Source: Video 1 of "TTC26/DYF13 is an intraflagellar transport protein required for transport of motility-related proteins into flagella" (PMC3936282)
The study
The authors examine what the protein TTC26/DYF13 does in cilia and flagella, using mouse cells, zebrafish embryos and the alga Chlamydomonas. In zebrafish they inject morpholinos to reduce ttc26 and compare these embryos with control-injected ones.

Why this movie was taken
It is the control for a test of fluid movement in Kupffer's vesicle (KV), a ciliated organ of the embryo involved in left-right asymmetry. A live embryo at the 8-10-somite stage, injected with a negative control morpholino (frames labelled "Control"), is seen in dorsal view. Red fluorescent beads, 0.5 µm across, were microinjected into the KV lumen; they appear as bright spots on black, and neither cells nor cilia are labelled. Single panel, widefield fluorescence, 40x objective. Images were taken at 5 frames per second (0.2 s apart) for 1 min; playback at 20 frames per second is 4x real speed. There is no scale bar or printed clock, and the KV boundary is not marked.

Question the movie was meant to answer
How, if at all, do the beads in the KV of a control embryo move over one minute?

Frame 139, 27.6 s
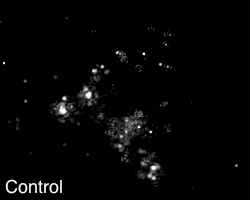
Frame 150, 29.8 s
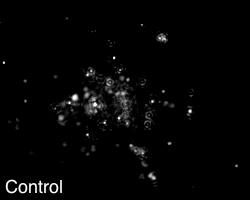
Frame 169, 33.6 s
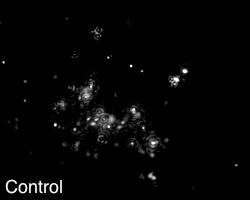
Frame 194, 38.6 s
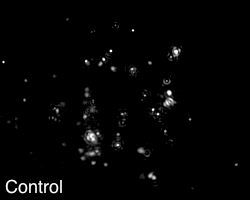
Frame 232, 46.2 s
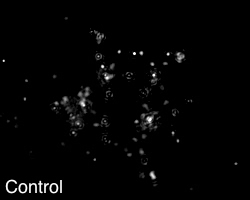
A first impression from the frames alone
A bead clump hovers for about 8 s while the vortex passes it, then is suddenly released. From about 36 s to 46.2 s the bright clump stays within a small area, wandering back and forth and switching between sharp and ringed, while other beads cross the far side. At about 46.4 s it sweeps away within about 2.5 s. A firmly stuck bead would not wander, and a bead in a steady stream would not stay. The clump may be in a stagnation zone between layers, in the small orbit around a single cilium, or loosely tethered to a cilium or lumen material. A transient bead-cilium contact would matter because cilia here are proposed to sense as well as drive flow. The hover and release are seen; the mechanism is inferred.

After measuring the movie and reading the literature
Bead clump lingers, loops, then leaves the edge
In the fluid-filled organ that helps set left and right in a zebrafish embryo, one clump of beads lingered near the edge for about seven seconds, then moved fast without getting anywhere, mostly turning against the main current, for about three seconds before being carried off.

The deciding tests, labelled cilia, depth and faster imaging, cannot be run here, and this is one event of one clump in one control embryo.

Cilia in Kupffer's vesicle (KV) drive a counter-clockwise vortex, shown here by beads. The first reader saw a clump stay near the far end of the ascending side and then leave. I followed it frame by frame. It is one object: neighbours pass it without replacing it, and stuck beads show no matching shift.

What is seen has three phases, not a hover and sudden release. The clump first creeps up the edge. For about 7 s (frames 182-218) it wanders within 4 pixels rms, with displacement growing as in diffusion and no plateau. For the next 2.6 s it covers 94 pixels of path for 5.5 pixels net. Then it leaves, and slows again at the top. About 2.4 turns appear clockwise, against the main vortex, but only 1.2 are unambiguous at 5 frames per second.

How unusual is this? Lingering is not: 5 of 34 long control tracks contain a similar quiet spell, though three are nearly static, and 28 of 47 in the flow-deficient morphant. Nor is speed alone: 8.6% of control steps are as long. Moving fast while going nowhere is rarer: 2 of 264 other control tracks and 0 of 172 morphant tracks. My rotation detector, however, fired twice in each movie; both morphant events are in crowded beads. The rotation test was chosen after seeing the track (p = 0.03).

The best reading, about 55% and untested, is a slow region near the wall followed by an encounter with the local flow of a beating cilium. The loop radius, perhaps 3-5 micrometres on an estimated scale, is comparable to cilium length, and the clump sits near the outline in Fig. 2H. Irregular flow from several cilia is the main rival. A loose tether is less likely but not excluded. The loops are also far slower than the ciliary beat unless aliased, unlike the one-loop-per-beat motion in the artificial node.

The source paper does not mention the event; its plotted tracks stop at frame 50. The closest opened paper, a KV flow model, describes loopy drift near mouse cilia and cites a chaotic layer at the KV wall. What remains is a single example of a known kind of motion. It is not evidence for adhesion or sensing.

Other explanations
(a) Slow layer plus irregular flow from several cilia, or shear between layers, with no single-cilium orbit: about 30%. For: frames 223-228 are irregular; aliasing. Against: smooth same-sense arcs at 219-222 and 229-233.
(b) Loose tether or transient stick, then detachment: about 10%. For: long stay, then exit. Against: no MSD plateau, slow arrival, slows again after leaving. A tether to a moving cilium could still give the loops.
(c) Replacement of clumps or tracking error: about 3%. Against: continuous isolated spot.
(d) Steady drift along the viewing axis: about 2%. Against: large in-plane movement; depth may also change, since the spot alternates between sharp and ringed.
(e) Stage shake: excluded by static beads.

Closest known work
Nearest: PMC4980428 (3D flow model of KV; passages read): particles near a cilium in the mouse follow a 'loopy drift'; cites Supatto et al. 2008 for a chaotic layer between cilium tip and KV wall. Same: near-cilium motion differs from bulk flow. Differs: time-averaged model, no tracked clump that lingers, loops and leaves.
PMC13267319 (artificial embryonic node; passages read): particles trapped and looping in a cilium vortex, then slow drift outside. Differs: scaled-up device, one loop per cilium rotation at 10 Hz; not an embryo. The loops here are far slower than the roughly 29 Hz beat, unless aliased, which is a mismatch.
PMC5544429 (KV flow sensing; passages read): cites local flow near KV cilia as chaotic. No bead capture in the passages read.
Supatto et al. 2008 was not found in the open collection and not read. Left as new: only a single in vivo sequence of lingering, looping and exit.

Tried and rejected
Rotation detector on bright spots: 2 events (5 windows) in each movie, so loop counts do not separate control from morphant; the morphant events are crowded. A looser scan over all tracks gave 17 of 7,560 control windows, in both directions, and 5 of 7,480 morphant windows, all clockwise. Speed alone was rejected as evidence, because 8.6% of control steps are as long. A second possible clockwise loop, frames 157-164, involves merging beads. Video 3 shows faint DIC cilia without a usable scale, so cilium orbit size and handedness were not compared.

